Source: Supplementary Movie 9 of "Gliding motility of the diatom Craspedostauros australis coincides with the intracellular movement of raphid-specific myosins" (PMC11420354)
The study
Raphid diatoms are single-celled algae with a rigid silica wall that glide on surfaces and have a lengthwise slit in the wall, the raphe. The authors tag actin and four myosins (CaMyo51A-D) with GFP in living Craspedostauros australis and compare their behaviour inside the cell with the movement of the cell, to test whether an actin-myosin system could drive gliding.

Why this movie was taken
It is one of a set on CaMyo51A-GFP in cells in different motility states; this one was chosen as a stationary cell. It was filmed by TIRF microscopy, which lights only what is close to the coverslip, at 10 frames per second; the printed clock runs from 0.0 to 20.0 s. Upper panel: CaMyo51A-GFP in green and chloroplast autofluorescence in magenta. Lower panel: the GFP channel alone, in grey, registered using the tracked chloroplasts so that any shift or rotation of the cell is removed. Scale bar 5 µm.

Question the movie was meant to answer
Where is CaMyo51A-GFP in a cell that is not gliding, and does its signal change position relative to the cell over time; if so, how?

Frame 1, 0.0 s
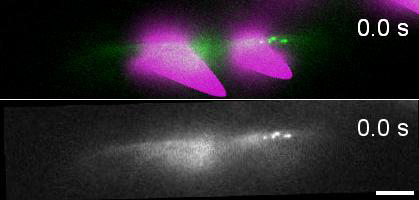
Craspedostauros australis is a glass-walled cell that glides along its raphe, the lengthwise slit through which adhesive material is thought to reach the surface. In raphid diatoms, two actin bundles are known to run just inside the membrane beneath the raphe. In the leading model, myosins walking on them pull on membrane-linked adhesive strands; because the strands are stuck to the substrate, force directed toward one pole pushes the cell toward the other. CaMyo51A is a candidate motor, and this cell tests whether it still travels when no gliding results.

At this moment most CaMyo51A-GFP near the coverslip is diffuse. It is strongest in the cytoplasm between the two chloroplasts, probably the central region around the nucleus, where the cell may simply be thicker. A fainter band extends along the long axis toward both poles, probably following the raphe and its actin. On that line, a few compact, bright spots cluster at the poleward end of one chloroplast, with no match on the other side of the cell centre. Each spot probably contains several motors gathered on a shared cargo or membrane patch, though the frame cannot show whether they are bound to actin. Whether they are parked or moving, and toward which pole, needs later frames.

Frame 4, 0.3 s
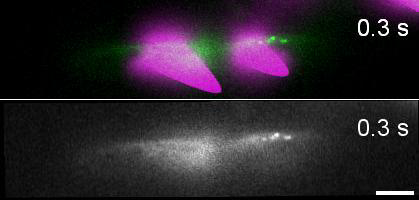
The CaMyo51A-GFP clusters are essentially parked over this interval. The same few spots keep their order and spacing along the probable raphe line, near the poleward end of one chloroplast, and none moves more than about 0.1 µm. At a few micrometres per second, in the range of diatom gliding speeds, a cluster would have advanced about a micrometre in 0.3 s, so sustained fast transport would show. Slow movement could still be hidden, and small brightness changes in the innermost spots are no more than flicker. The motors may be tethered to a stationary cargo or membrane patch, be held on actin without net stepping, or step too slowly to show yet.

The chloroplast tips appear to draw back by roughly half a micrometre at 0.3 s, but the chloroplasts' other edges stay put and all the fluorescence, CaMyo51A-GFP included, dims by several percent at the same moment. That is a brightness dip in the imaging, not evidence that the cell rocks or that the chloroplasts move.

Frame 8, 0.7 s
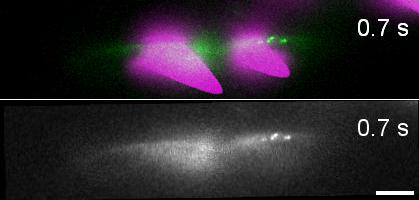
The CaMyo51A-GFP clusters begin to part company at a scale the eye easily misses. The outer member of the paired inner cluster shifts about 0.15 µm toward the cell centre between 0.3 and 0.7 s, while its poleward neighbour moves less than 0.1 µm and the order of the spots is unchanged. That makes transport at micrometres per second unlikely, but slow centreward creep of a few tenths of a micrometre per second has probably started. The spot closest to the cell centre brightens and fades with a shift below 0.1 µm, so it gives no evidence of stepping.

The chloroplasts give no sign of a whole-cell movement that would explain the shift: their inner and outer edges hold still. Their tips seem to move out, back and out again, but in step with brightness across both fluorescence channels, so this is flicker in the imaging rather than a wobbling cell.

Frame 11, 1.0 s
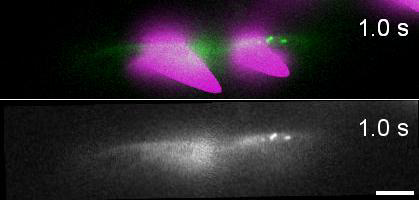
Part of the CaMyo51A-GFP is creeping toward the cell centre. In the paired inner cluster the outer spot has now advanced about 0.3 µm in the first second and is closing on its partner, so the pair blurs into one short streak. The poleward neighbour has moved only about 0.1 µm the same way, and the faint innermost spot lies about 0.3 µm nearer the centre than at the start. All the shifts point the same way, while the edges of both chloroplasts stay put, so a displacement of the whole cell is unlikely to cause them.

A pace of about 0.3 µm/s is slow for gliding but plausible for motors stepping under load, for a dragged cargo, or for a slow flow of the structure they sit on. Diffusion of a small free vesicle could also cover this distance, though not usually with neighbours shifting in the same direction. The frames do not show what the clusters are attached to.

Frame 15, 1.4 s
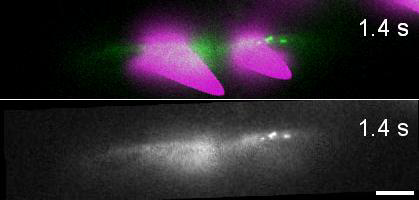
CaMyo51A-GFP continues its slow drift toward the cell centre. From 1.0 to 1.4 s the poleward neighbour advances about 0.15 µm, at 0.3-0.4 µm/s, while the pair, now almost merged, adds less than 0.1 µm. Both therefore lie 0.3-0.4 µm nearer the centre than when filming began. The faint innermost spot, which had dimmed by 1.0 s, sharpens again by 1.4 s at the same position, so it is a persisting site that has stopped shifting while its outer neighbours move up toward it. That difference between spots a micrometre or so apart fits motors moved or held individually better than a displacement of the whole raphe line.

The dimming and recovery of the innermost spot partly follow a flicker shared by all the fluorescence, so they need not mean that motors left and returned. The swing of the chloroplast tips follows the same flicker, and their other edges do not move.

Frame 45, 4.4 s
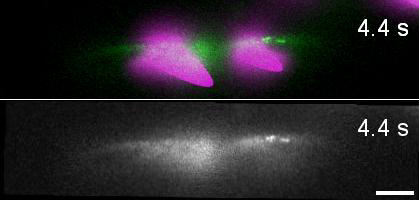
CaMyo51A-GFP is now clearly sorting into clusters that creep and clusters that stay. The paired cluster merges by about 3 s and then elongates: by 4.4 s its inner part is about 0.7 µm nearer the cell centre than at 1.4 s, while another part is left behind. The poleward neighbour also stretches into two spots, one about 0.5 µm farther toward the centre and one that remains near the starting place. The faint innermost spot dims without moving. Motors stepping slowly on actin while others stay bound to a fixed site would produce this pattern. A shift of the whole cell would not, since neighbours on the same line behave differently and the chloroplasts' inner edges hardly move.

Both chloroplast tips have meanwhile drawn back by 1-2 µm and the chloroplasts beside the raphe line dim. The cell may be tilting or lifting slightly from the coverslip, or focus may be changing; the frames do not separate these.

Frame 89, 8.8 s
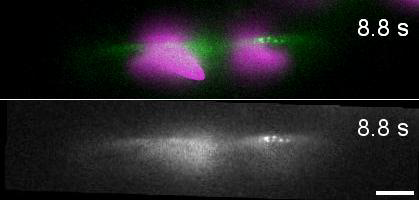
CaMyo51A-GFP on this raphe arm resolves into a row of alternating moving and stationary clusters. The bright inner cluster draws away from the spot it left behind, advancing about 0.5 µm toward the cell centre by 8.8 s, while that spot does not move at all. The inner of the two poleward spots likewise advances about 0.5 µm, most of it between 5 and 6.5 s, and its outer partner stays put and fades. The gap therefore fills because existing clusters separate, and the tracks can be followed through the rearrangement.

The opposite arm has motion too. A faint CaMyo51A-GFP spot becomes visible there at about 7.3 s and moves toward the cell centre at about 0.5 µm/s, covering nearly 1 µm by 8.8 s. The two arms thus carry CaMyo51A in opposite directions along the cell, both inward, which no displacement of the cell could mimic. If both pulled on adhesive strands, their forces would oppose each other.

Fluorescence along both arms and in the centre falls to a minimum near 7.5 s and partly recovers, so a shared change in height or focus probably explains much of the lost chloroplast tip.

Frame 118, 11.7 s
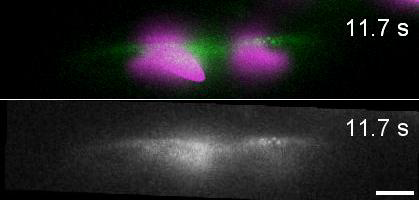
CaMyo51A-GFP loses its brightest accumulation as that cluster breaks up and spreads toward the cell centre. The inner cluster, compact and intense at 8.8 s, weakens by about 10 s and ends as several faint spots. Its main part moves about 0.4 µm centreward, while a faint fraction runs ahead, covering about 1 µm by 11.7 s at roughly 0.4 µm/s. The next spot poleward stays fixed, but the one beyond creeps up to it and narrows the gap from about 0.9 to 0.6 µm. The outermost spot, long stationary, starts inward during the last second. Motors or their cargoes therefore seem to switch between holding and moving.

On the opposite arm the faint spot slows and adds only about 0.2 µm, still toward the centre.

Both chloroplasts end close to their 8.8 s outlines, so a changed tilt explains the break-up poorly. Some motors may have dispersed into the surrounding pool, and bleaching of long-held molecules could also dim the cluster.

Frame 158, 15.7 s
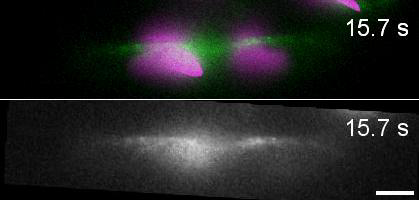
CaMyo51A-GFP keeps moving inward on both raphe arms. On the arm with the clusters, the inner patch advances about 0.5 µm toward the cell centre and softens into a streak as it nears the faint fraction that ran ahead earlier and now stands still. The fixed spot about 1.7 µm poleward at 14.3 s does not move, and the creeping spot beyond it has closed up beside it by about 13 s. The outermost spot advances another half micrometre and is lost at about 14.4 s. On the opposite arm the lone spot brightens and moves about 0.6 µm centreward, so the sharper thin line seen there at 15.7 s contains a travelling cluster. Inward movement from both ends would balance if both sets of motors were coupled to adhesive strands, one possible reason the cell stays in place, though coupling is not shown here.

The chloroplast beside the clusters dims and shrinks more than the other, so this end may have lifted slightly from the coverslip. A neighbouring cell has moved closer, but nothing shows that it is pushing this one.

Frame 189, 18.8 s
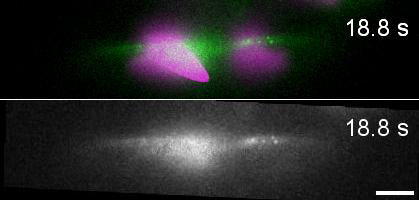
The inner CaMyo51A-GFP patch makes one of its clearest moves, about 0.8 µm toward the cell centre between 15.7 and 18.8 s, with most of it before 17.5 s. It merges with or passes the faint stationary fraction ahead of it. Behind it three spots hold station: a faint one that appeared near 16 s, and a poleward pair about 0.6 µm apart, set obliquely to the line. One member of that pair is the spot that has not moved since it was left behind; its partner lies where the creeping poleward cluster came to rest. They might sit on the two parallel actin bundles known to run beneath the raphe, but actin is not labelled here and two neighbouring cargoes would look the same.

On the opposite arm the spot advances about 0.4 µm by 17 s and then halts, so movement there is intermittent as well.

CaMyo51A-GFP and chloroplast signal brighten together along the whole cell to a peak near 17.5 s and then fade, and the far chloroplast's tip extends and retreats with them. A change in height or focus of the whole cell explains this at least as well as a roll.

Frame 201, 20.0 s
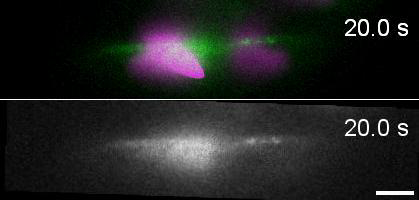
CaMyo51A-GFP ends the movie still moving in part. The inner patch advances another 0.3 µm toward the cell centre between 18.8 and 20.0 s, while the poleward pair and the faint spot between stay in place, so the row now spans a little over 3 µm. The pair keeps its spacing of about 0.6 µm and its oblique setting, which neither strengthens nor weakens the idea that its spots sit on separate actin bundles. The spot on the opposite arm has halted and dims slightly. The far chloroplast's tip and the central fluorescence fade together, so no separate roll of the cell need be invoked.

Over 20 s, CaMyo51A in this stationary cell is neither uniformly parked nor carried toward one pole. Some clusters stay within about 0.1 µm for many seconds while others creep inward on both raphe arms, at about 0.15 µm/s on average with bursts of 0.3-0.5 µm/s. Because the arms move in opposite directions, their pulls on the substrate would tend to cancel, which is compatible with a motor role. It could equally be cargo traffic unrelated to gliding; deciding requires comparison with moving cells.

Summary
CaMyo51A is a candidate motor for gliding: in the leading model, myosins on actin beneath the raphe pull substrate-bound adhesive, and the cell moves opposite to the motors (PMC11962607). In this non-gliding cell, most CaMyo51A-GFP is diffuse, strongest between the chloroplasts and fainter along the probable raphe line, with bright clusters on one arm. From the first second some of these clusters creep toward the cell centre. The brightest pair merges by about 3 s, sheds a spot that then stays fixed, and continues inward, losing compactness after about 10 s and ending 3-3.5 µm nearer the centre. A poleward cluster creeps about 1.9 µm the same way before halting at about 13-14 s. Averages are 0.1-0.2 µm/s, with bursts of 0.3-0.5 µm/s.

On the other arm, a fainter spot visible from about 7 s also moves inward, about 2 µm by 17 s, then halts. The two arms thus carry CaMyo51A in opposite directions along the cell. One spot left behind stays within about 0.1 µm from 4.4 to 20 s, so the cell itself is not sliding. Signal across the cell slowly falls and rises, with minima near 7.5 and 14 s and a peak near 17.5 s, probably from a change in height or focus, perhaps with some tilt.

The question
Largely answered. CaMyo51A-GFP lies in a diffuse central pool, a faint band along the probable raphe line, clusters on one arm and at least one travelling spot on the other. Its signal does change position relative to the cell: clusters creep intermittently from the arms toward the centre while others, sometimes less than a micrometre away, stay fixed. The movement appears before and after registration, and opposite shifts on the two arms beside a stationary spot exclude whole-cell displacement. The main tracks can be followed, although splitting and merging mean that a cluster need not keep the same molecules. No run at the micrometre-per-second speeds typical of gliding cells of this species (PMC13056149) is visible. Actin attachment and a role in gliding are untested here.

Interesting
First, inward movement on both arms at once suggests that opposing pulls could hold the cell still. Later work, citing earlier observations on raphid myosins in this species, reports opposing movements during pauses or very slow movement (PMC13056149). I am confident of the inward motion, more so on the bright arm, but unsure that it bears force. Measuring traction, or watching whether one arm reverses when gliding starts, would test it.

Second, moving and stationary clusters sit side by side. A uniform flow of the whole actin bundle would carry all of them, so individual stepping, cargo tethering or the two bundles behaving differently fit better. In the study's stationary GFP-actin cell, the actin pattern holds its place, which also argues against flow, though that is a different cell. Two-colour imaging with actin and tracking of photoconverted clusters, with and without latrunculin, would help.

Third, bright clusters occupy mainly one arm. Motors may load unequally, or tilt may hide them; volumetric imaging of many stationary cells would tell. The rapid in-and-out of the chloroplast tips, about three times a second, is not a rhythm of this cell: all fluorescence flickers in phase, and other cells in the study show the same frequency.

